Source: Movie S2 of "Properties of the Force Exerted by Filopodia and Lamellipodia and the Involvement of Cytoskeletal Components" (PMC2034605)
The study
The authors use optical tweezers to measure forces exerted by filopodia and lamellipodia at the growth cones of differentiating neurons. The neurons are dissociated from dorsal root ganglia of 10 to 12 day old rats, plated on poly-L-lysine-coated glass and cultured for 24 to 48 h.

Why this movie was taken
It is a basic example of the bead assay, with no inhibitor mentioned. A 1 µm amino-functionalised silica bead is held by a 1064 nm infrared laser trap close to a growth cone, at 37°C. Trap stiffness is 0.02 pN/nm. Single greyscale transmitted-light view, no fluorescent marker; the exact contrast mode is not stated for this movie. The cross, black here, appears to mark the bead's equilibrium position in the trap, as in the matching figure. Time in seconds is at upper right, from 0.00 to 115.20. Acquisition is given as 5 Hz, but the file's frames average about 0.8 s apart. Scale bar 2 µm.

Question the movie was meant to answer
How do the growth cone and the trapped bead interact, and what happens to the bead's position relative to the trap centre over time?

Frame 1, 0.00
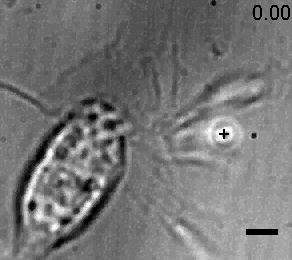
This is the leading part of a sensory neuron, where a growth cone explores its surroundings through actin-driven protrusions. The thick, granular body, packed with vesicles and other organelles, is probably the growth cone's central region, though a small cell body can't be excluded from this view. From its distal flank spreads a thin, organelle-poor sheet, the lamellipodium, with finger-like filopodia radiating from it.

In growth cones generally, actin filaments polymerise against the membrane at the front, as parallel bundles in filopodia and a branched network in lamellipodia, while myosin and membrane tension help drive retrograde flow rearward. Extension or retraction reflects the balance between the two, and microtubules support the structure from behind.

The trapped bead acts as a spring scale: a protrusion that pushes it, or adheres and pulls it, shifts it from the trap centre, at about 2 pN per 100 nm while the trap stays linear. The amino surface may also favour adhesion to the membrane.

At the start, the bead sits on the cross, so the cell exerts no resolvable net lateral force on it. The growth cone is already extended, with stout, ridge-like processes on either side of the bead and fainter lamellar folds behind it. The bead lies within reach, but a single frame cannot show whether they touch.

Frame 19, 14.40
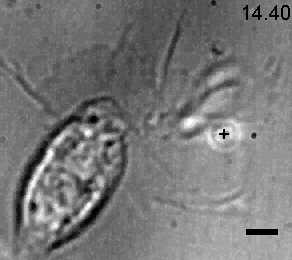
The growth cone is remodelling its leading edge around the bead within seconds, without yet loading it. The process on the bead's near flank fades over the first 7 s or so, while the stout pair on the other flank draws back by about 1.5 µm and bends. That is roughly 0.1 µm/s, close to the 0.08 µm/s retrograde flow measured in other DRG lamellipodia (PMC4713067), so retraction probably outpaces tip assembly here, although tilting out of focus could also shorten or hide a process.

Between the pair and the bead, a compact, strongly refracting fold gathers, probably a lamellipodial ruffle lifting off the glass. Farther out on the near flank, a double-edged process, probably a filopodium or narrow lamellar fold, sweeps about 40° toward the bead, fastest at around 11–13 s, and curves. Beyond the stout pair, a separate filopodium leans only about 15° toward the bead's side. Such sweeping probably reflects actomyosin flow at the base.

The bead stays on the cross, so any sustained lateral force is probably below a few piconewtons, even with membrane so close. Proximity alone does not establish contact.

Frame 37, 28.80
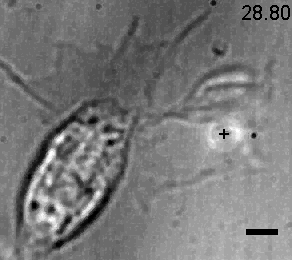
The growth cone now turns from gathering membrane to extending it. The refracting ruffle beside the bead collapses within about 5 s, and slender processes lengthen in its place, with one edge running up to the bead's rim by about 24 s. The neighbouring stout pair regains roughly 1 µm of reach, so actin assembly at the tips probably outpaces retrograde flow again, although the ruffle settling back onto the glass could contribute. On the opposite flank, the double-edged process that had swept toward the bead turns about 20° further, thins and shifts closer, with faint membrane appearing just beyond it by the end. The filopodium beyond the stout pair leans a further 15–25° toward the bead's side.

The bead stays centred on the cross, so lateral force remains unresolved. Its contrast flickers from frame to frame, as it has since the start, so the dim, distorted ring at 28.8 s is not evidence of lasting vertical displacement or of membrane passing over or under it. The edge at its rim makes contact likelier, but not proven.

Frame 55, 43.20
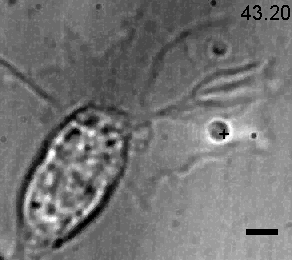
The growth cone now loads the trapped bead, first sideways, then along the optical axis and rearward. By 32 s the bead sits about 0.15–0.2 µm off the cross, away from the ridges and toward the opposite fold, and it stays there until about 37 s. That is nominally 3–4 pN: the lengthening ridges may be pushing it, or the fold pulling. Around 35 s, within about 1.6 s, its centre flips from bright to dark, so it has probably also moved vertically, perhaps as a lamellipodium slid beneath and lifted it; without calibration, the direction is unknown.

From about 37 s the bead swings back past the cross, rearward and toward the ridges, at roughly 0.1 µm/s, reaching about 0.4 µm by 43.2 s. The rearward part suggests adhesion, with membrane on the bead coupled to retrograde actin flow, and the rate fits that. Membrane beyond the bead pushing it back, or lensing by overlying membrane, could contribute. A displacement lasting several seconds makes contact much firmer.

Meanwhile, the ridges beside the bead lengthen and then swing away from it, while the fold on the opposite flank advances about 1 µm toward it. The far filopodium bends, so protrusion and withdrawal continue side by side.

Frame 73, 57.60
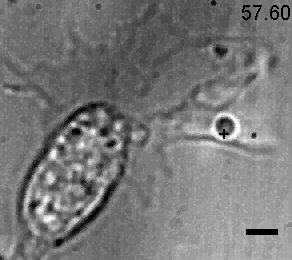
The growth cone keeps the bead loaded, but the load changes direction. The bead moves about 0.6 µm from the trap centre by 48–50 s, mostly toward the ridges and partly toward the body. At 51.2 s it jumps nearly 0.6 µm within 0.8 s, to about 0.3 µm on the outward side of the trap axis. It then creeps rearward at about 0.08 µm/s until 56 s, passing within 0.2 µm of the centre, and is drawn or pushed toward the ridges again, to about 0.5 µm by 57.6 s. In related work by this group, lateral force is taken as linear only within 250 nm (PMC3749134), so no firm force follows from the larger excursions.

The jump suggests an adhesion slipping, but recoil to the trap centre would not carry the bead past it, so another contact, perhaps the incoming fold, probably pushed or pulled it outward. The creep that follows fits renewed coupling to retrograde flow. The sideways turn weakens my earlier emphasis on rearward pulling alone: the opposite fold sweeps in and straightens into a ridge alongside the bead, so it may be pushing, while the ridges could be pulling. The bead's centre stays dark, so its vertical displacement probably persists.

Meanwhile the parallel ridges merge into a loop, probably a ruffling lamella, and the process on the cell's far side bends and appears to fork.

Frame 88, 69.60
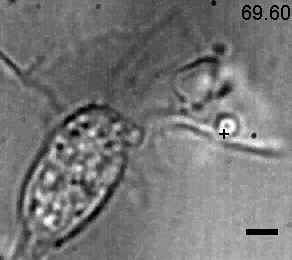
The growth cone now releases or reverses much of the bead's vertical displacement while keeping its sideways load. The bead stays roughly 0.5–0.65 µm from the trap centre wherever it can be followed, shifting about 0.2 µm outward along the ridge by 62 s. Its dark centre persists to 64 s, nearly vanishes at 67.2 s and is bright by 69.6 s, so it has probably passed through focus, back toward or beyond its starting height. Vertical and lateral loading can thus separate, perhaps because a lamella under or over the bead subsides while lateral contact holds. Overlying membrane could also alter the contrast.

Beside the bead, the ruffled loop collapses by about 64 s, and its distal edge then draws back by 1–2 µm into thick, angular folds, consistent with retraction by actin flow. On the bead's other side, the ridge stays extended but kinks and loses contrast where it passes the bead, suggesting deformation or tilt there. The far-side process straightens and lengthens, its side branch now clearer, so retraction remains local.

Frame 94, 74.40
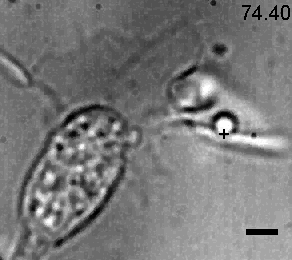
The growth cone keeps its sideways hold on the bead while driving it further along the optical axis. The bead stays about 0.5–0.6 µm from the trap centre, but shifts about 0.2 µm toward the cell body, so the load now has little outward component. From about 71 s its centre fills with light and its dark ring thickens. The bead has therefore probably continued through focus rather than merely settling back, which tempers my reading of simple vertical release. Stable contrast in the cell body over these seconds argues against focus drift.

The folds beside the bead keep compacting and merge into one curved edge by 74.4 s, while a triangular veil becomes clearer between them and the bead, probably a lamella tilting or thickening. The opposite ridge brightens distally, and its inner part reorganises into a strand reaching the bead's rim, a possible pulling link. The far-side process also brightens and loses its visible side branch, perhaps by lifting or retraction.

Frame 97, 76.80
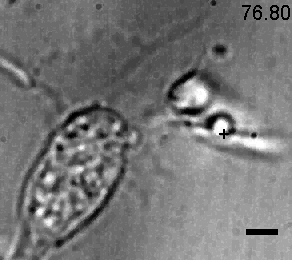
The growth cone now redirects its hold on the bead toward the cell body, with little change in the bead's overall displacement. From about 75 s the bead creeps roughly 0.15–0.2 µm rearward while easing slightly back toward the trap axis. It stays about 0.45–0.5 µm from the cross. The rearward rate, near 0.1 µm/s, again fits adhesion to membrane coupled to retrograde actin flow, and the strand still meets the bead's cell-facing rim.

The ridge drifts slightly away from the bead without a matching loss of deflection, so steady pushing by the ridge looks less likely and pulling more so, although the veil could also be hauling on it.

Beside the bead, the folds retract about half a micrometre and round into a thick, sharply bounded mass, probably as actomyosin contraction gathers the lamella. The bead's centre stays bright, so its axial displacement persists, but its dark ring thickens on the cell-facing side, perhaps from membrane pressed against it or overlapping it there.

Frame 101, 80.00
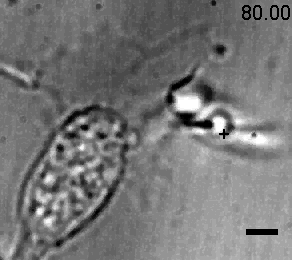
The growth cone now concentrates its pull on the bead through what looks like a thick strand of membrane and cytoskeleton. From about 77.6 s the strand at the bead's cell-facing rim darkens and thickens, and by 80 s it joins the folded lamella beside it. The bead moves a further 0.2 µm or so, obliquely toward the folds and the cell body, to about 0.65–0.7 µm from the trap centre. That is far outside the range where a linear force estimate can be trusted.

The folded mass compacts and sinks toward the strand, while a line between it and the growth cone body darkens. Actomyosin contraction, transmitted through adhesion to the bead, would explain both, although membrane wrapping or folding could also thicken the strand. A thin spike left at the mass's outer corner may be a retraction fibre or filopodium.

The opposite ridge drifts slightly back toward the bead's side, following it rather than clearly driving it, so pulling remains likelier. The bead's centre stays bright but narrows, probably as the strand overlaps it.

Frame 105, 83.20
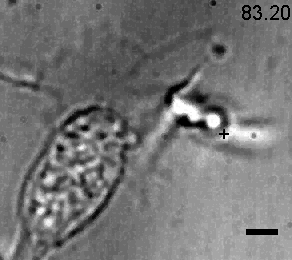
The growth cone now hauls the bead rearward faster than before, to about 1.05 µm from the trap centre. The bead covers roughly half of the added 0.35–0.4 µm by about 81.6 s or a little beyond, near 0.15 µm/s, then slows to about 0.07 µm/s. At this distance the trap is probably well outside its linear range, and its restoring force may be falling, so slowing need not mean a rising load and no force estimate is reliable.

The strand shortens as the bead approaches the folded lamella, whose mass flattens into a band reaching toward it. A straight ridge also emerges between the folds and the growth cone body. Together these suggest tension carried by contracting actomyosin through adhesion to the bead, though membrane folding could contribute. The opposite ridge is left farther behind, strengthening pulling over pushing.

The spike on the folds grows clearer, and the far-side process reverses contrast, probably by tilting or changing height.

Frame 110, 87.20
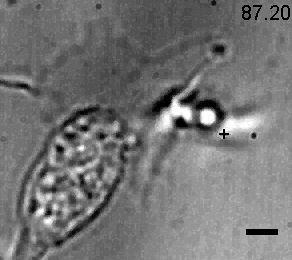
The growth cone keeps hauling the bead toward its body, now about 1.45 µm from the trap centre and speeding up. The bead creeps at roughly 0.06–0.08 µm/s until about 85.6 s, then at nearly 0.15 µm/s. Acceleration this far out would fit a trap that has lost most of its grip, so contractile flow moves the bead against little resistance; the faster motion need not mean a stronger pull.

The bead and folds draw closer, but the bright bridge between them recedes and the bead's dark ring becomes nearly complete as its centre enlarges. Membrane has probably slid off that rim, or the bead has shifted further axially, so the visible strand may not be the only link.

The opposite ridge no longer lags, correcting my last note: it follows the bead, and its distal end withdraws about 0.7 µm. That suggests attachment and towing, though a push from behind remains possible. The spike on the folds now runs as a thin filament toward a stationary particle that the retreating lamella's edge had reached at 65–70 s. It is therefore more probably a retraction fibre anchored there, under tension, than a newly grown filopodium.

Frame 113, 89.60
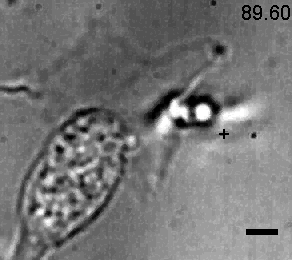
The growth cone keeps drawing the bead in at about 0.17 µm/s, with no pause, to roughly 1.85 µm from the trap centre. That steady rate fits continued retraction by actin flow and myosin contraction against a trap that now offers little resistance, so it gives no measure of force. The path runs obliquely across the cell's flank, largely toward the folded lamella, so my earlier "toward its body" was too simple: the folds are probably the more immediate pulling site.

The bead closes on the folds while their bead-facing lobe also recedes slightly, and dark margins above and below now join the two into one outline. Membrane may be bridging or partly enclosing the bead, although overlapping refraction could produce the same appearance.

The opposite ridge swings along with the bead, its near end staying at the bead's rim. This favours towing through a shared membrane sheet, but cannot rule out a push.

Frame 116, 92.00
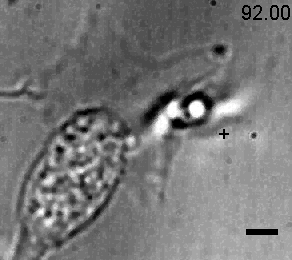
The growth cone keeps hauling in the bead, now with the folded lamella moving almost as one unit with it. The bead gains nearly 0.5 µm, reaching about 2.3 µm from the trap centre at roughly 0.2 µm/s; the folds recede about 0.3 µm, so the gap closes only slightly. This shared motion probably reflects contractile actin flow carrying both rearward, with the folds no longer a fixed pulling site. A clearer strand between the folds and growth cone body may transmit tension, and a dark fibre behind the folds also lengthens or comes into focus.

The thin filament from the folds bends and fades near its base after about 90.4 s, suggesting slackening or sideways drag. That weakens my earlier reading of it as taut.

The opposite ridge tilts further and follows at a similar pace, consistent with towing, though a push from behind remains possible. The far-side process kinks and its side branch reappears, so its earlier loss was probably a height change.

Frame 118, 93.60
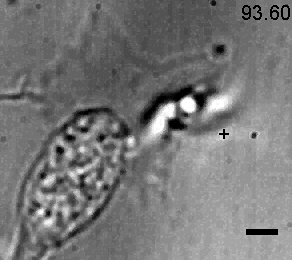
The growth cone now hauls the bead in about twice as fast, at roughly 0.35 µm/s, taking it to about 2.9 µm from the trap centre. That exceeds the roughly 0.1 µm/s typical of retrograde flow in other growth cones, so the lamella is probably collapsing or recoiling as a unit under actomyosin contraction and membrane tension, with the trap now offering little or no hold.

The folds recede only about 0.2 µm, so the bead is catching up with them, unlike the near-shared movement of my last note. Their two lobes fuse, and their outer margin becomes continuous with the bead's outer rim while its trap-facing rim fades. Membrane is probably draping over the bead, though overlapping refraction could mimic this.

The opposite ridge travels at least as fast, about 0.6 µm, keeping its spacing, so bead and ridge probably share one retracting sheet. The filament from the folds shrinks to a small nodule at the bead's outer rim, and the fibre behind the folds fades, suggesting slack, retraction or tilting out of focus.

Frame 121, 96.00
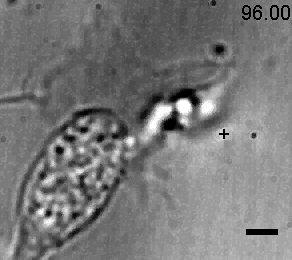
The growth cone slows its haul on the bead while continuing to gather the surrounding lamella. The bead moves only about 0.25–0.3 µm, to roughly 3 µm from the trap centre, and its speed falls from nearly 0.2 to below 0.1 µm/s. The fast phase was therefore brief, fitting a recoil that is running out or meeting the compacted folds, which recede only slightly.

The opposite ridge's bright core keeps moving at about 0.25–0.3 µm/s, shortens and closes on the bead. That weakens my last suggestion that bead and ridge move as a single sheet: the ridge is probably contracting or refolding, and could now push the bead. A faint veil with a thin edge remains beyond it, so membrane still reaches distally.

The dark margin joining folds and bead breaks, so membrane draping across both is less certain. A small bright fold grows at the bead's inner rim, probably locally bunched membrane. A strand between the folds and the growth cone body sharpens, a possible tension path.

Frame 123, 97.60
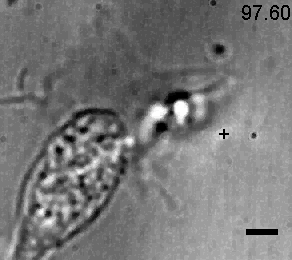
The growth cone is still reeling the bead in, but the pull now swings toward the cell body. The bead travels about 0.25 µm at roughly 0.15 µm/s, yet its distance from the trap centre barely grows, staying near 3 µm, because it moves across the earlier path. It has not stopped, so my view of a recoil running out was only partly right; the rate is again compatible with retrograde actin flow.

The folds draw back about 0.3 µm, slightly opening the gap to the bead, while their dark outer margin and body-facing end fade. They probably flatten or tilt, so simple jamming against them looks less likely to have slowed the bead. The opposite ridge advances on the bead by about 0.5 µm, mostly in the first 0.8 s, and weakens. It could push, but shared retraction fits equally well, since the distal veil's tip also withdraws about half a micrometre.

The small inner fold merges optically with the bead's centre, probably adherent membrane. On the far side, the side branch sharpens, by regrowth or settling into focus.

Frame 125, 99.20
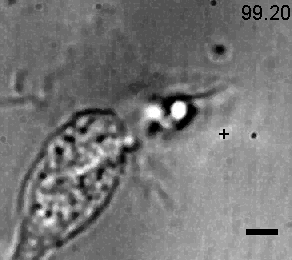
The growth cone is packing the retracting lamella onto the bead while the bead slows to roughly 0.1 µm/s, about 3.1–3.2 µm from the trap centre. The opposite ridge loses its bright core within 0.8 s, and a dark crescent thickens on the bead's trap-facing rim. The ridge has probably folded against or around the bead, although a change in height could also reverse its contrast. If it is pushing at this point, it adds little speed.

The folds recede about 0.3–0.4 µm, outpacing the bead, and shrink from an elongated band to a compact knot. A small link still spans the widening gap. Their strand toward the growth cone body fades as a dark hook forms at the body's margin, so this tension path may have shortened into the margin, slackened or tilted.

Distally, a thin process now runs clearly from the bead's outer rim, probably a retraction fibre or folded veil edge. Some membrane therefore still extends outward, and the surrounding sheet is thinning or leaving focus.

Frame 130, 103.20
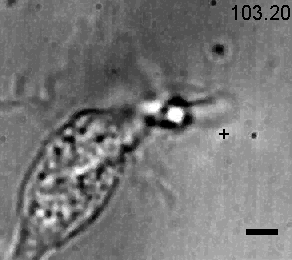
The growth cone keeps drawing the bead in, but the motion turns from the folds toward the cell body. The bead moves about 0.2 µm toward the folds by 101.6 s, at under 0.1 µm/s, then swings about 0.3 µm sideways at nearly 0.2 µm/s. It remains 3.2–3.3 µm from the trap centre, so that distance now hides continuing movement.

The bright knot of folds almost stalls while its darker lobe shifts by up to 0.4 µm, and a dark margin again joins the lobe to the bead. The folds no longer outrun the bead and may have rotated or refolded. A band between lobe and growth cone body sharpens, so the fading strand in my last note was probably tilted or slackened rather than lost. Tension along it could turn the bead.

The crescent breaks into segments, weakening my idea of a ridge wrapped around the bead. The outer process shortens and pivots with it, beside a clearer rounded veil, so attached membrane is probably being towed.

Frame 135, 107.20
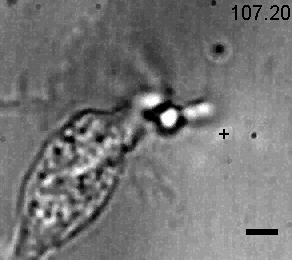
The growth cone keeps reeling in the bead at a steady 0.1 µm/s or so, in the usual range of retrograde actin flow, while gathering the last distal membrane behind it. The bead gains about 0.4 µm, ending near 3.5 µm from the trap centre, so its distance is growing again.

The outer veil shortens faster than the bead moves: its tip withdraws about 1 µm and the remainder becomes compact and strongly refracting, like the earlier ruffles. The process beside it shrinks to a short fragment and loses its visible join to the bead. This veil is probably contracting or folding rather than simply being towed, as I suggested last time.

The folds and their dark lobe shift about 0.4 µm sideways while the bead moves the other way, so the pair pivots around a persistent junction, fitting firm adhesion. The bead's dark rim becomes continuous with the lobe, possibly from bridging membrane, while both margins of the growth cone body sharpen into lines reaching toward the pair. They may carry tension, though height changes could also expose them.

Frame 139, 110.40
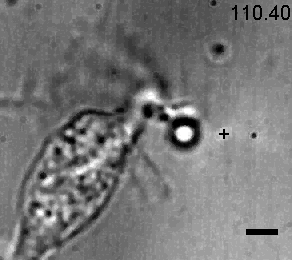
The growth cone loses its grip on the bead, and the trap probably begins to recapture it. The bead is still drawn in, to about 3.75 µm from the trap centre at 108.8 s, swings roughly 0.6 µm sideways by 109.6 s, then moves nearly 1 µm outward in 0.8 s, ending about 2.5 µm away. The dark bridge to the folds splits at the same time, leaving its lobe behind as separate spots while the bead's ring becomes round and complete. Adhesions or bridging membrane have therefore probably peeled away under tension. This corrects my "firm adhesion".

The outward move is several times faster than the earlier pull but needs little force: viscous drag on a free 1 µm bead at this speed is about 0.01 pN. Even a weak residual trap pull could suffice, so my view of a trap with almost no hold needs tempering.

The distal veil keeps retracting, its tip by about 1 µm, and now lies against the bead. A remaining tether there is possible, so release may be incomplete.

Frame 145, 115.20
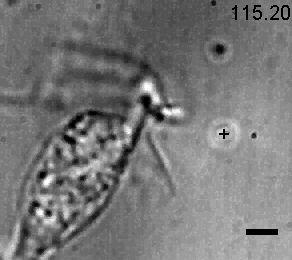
The growth cone loses the bead completely, and the trap takes it back. Until 112.0 s the bead wanders by 0.5–0.7 µm between frames, still about 2 µm from the trap centre; by 112.8 s it sits on the cross and stays there. A freely diffusing 1 µm bead could make such steps, so my last note was too quick to credit the trap with the outward move; diffusion or a loose tether fits too. The final jump, at least 2.5 µm/s, needs only about 0.02 pN against drag. The bead's much paler contrast indicates a return to another height, probably the trap's, and its centre again flickers between frames as it did before it was loaded.

The growth cone keeps remodelling unloaded: the distal veil loses another 0.9 µm, while the folds shift about 0.35 µm sideways and their dark spots rejoin. Retraction therefore does not need the bead's load to continue, although the bead could still have helped start it. Behind them, a lifted, ridged lamella swings tens of degrees rearward, while a filopodium on the bead-facing flank straightens and sharpens, by stiffening, lengthening or settling into focus.

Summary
A growth cone explores by assembling actin at its edge while flow and contraction draw the edge back, and adhesion can pass that motion to an object. Until about 31 s, its ruffles and filopodia remodelled around the bead without resolvable lateral force. At 32–37 s the bead sat 0.15–0.2 µm off the trap centre, away from the ridges, and around 35 s its contrast flipped, probably by vertical displacement. It then swung rearward and toward the ridges, reaching about 0.6 µm by 48–50 s, jumped past the trap axis at 51.2 s, and held at about 0.45–0.65 µm from 57 to 77 s. Neighbouring lamella then compacted, and the bead moved inward at 0.06–0.35 µm/s, reaching 1.45 µm at 87.2 s, about 3 µm at 97.6 s and 3.75 µm at 108.8 s. Retraction probably pulled it through adherent membrane, with actomyosin the likely but unlabelled motor. The dark bridge to the folds split by 110.4 s, and the bead was back on the cross from 112.8 s to the end, while the edge kept remodelling.

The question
The movie answers this partly. The positional answer is clear: the bead is centred at 0.00 s, displaced at 69.60 and 87.20 s, about 3 µm away at 97.60 s and centred again at 115.20 s. The interaction is sustained and mainly inward after about 77 s, and its following of the retracting membrane favours adhesion and pulling. The earlier sideways loads are ambiguous, because folds on either side could have pushed or pulled. Force is less secure: related work from this group takes lateral force as linear only within 250 nm (PMC3749134), which here means up to about 5 pN. The first sideways shift, nominally 3–4 pN, falls inside that range; most later displacements do not. Vertical force, the attachment itself and the motor cannot be determined from this single uncalibrated view.

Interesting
First, the bead moved sideways about 3 s before its contrast flipped, and at 64–70 s the contrast reversed while lateral displacement held. A lamella may load objects vertically and laterally through separate contacts; DRG lamellipodia are known to lift by 3–5 µm (PMC3749134). I am moderately sure of axial motion, but not of its direction or cause. Calibrated three-dimensional bead tracking with a membrane dye would test this.

Second, the inward speed peaked near 0.35 µm/s around 93 s, well above the 0.08 µm/s retrograde flow measured in DRG lamellipodia (PMC4713067), as the lamella gathered. This could be collective collapse or recoil added to flow. Confidence is moderate for the speed, low for the mechanism. Actin speckle imaging beside the bead, with and without blebbistatin, would separate them.

Third, the bead-side lamella withdrew while the far-side process kept remodelling, and retraction continued after release. Bead contact may trigger local withdrawal, or this may be the spontaneous cycle, which averages about 87 s in DRG lamellipodia (PMC4713067); one cell cannot tell. Compare matched growth cones with no bead, a passivated bead, and laser alone, imaging calcium and RhoA activity.

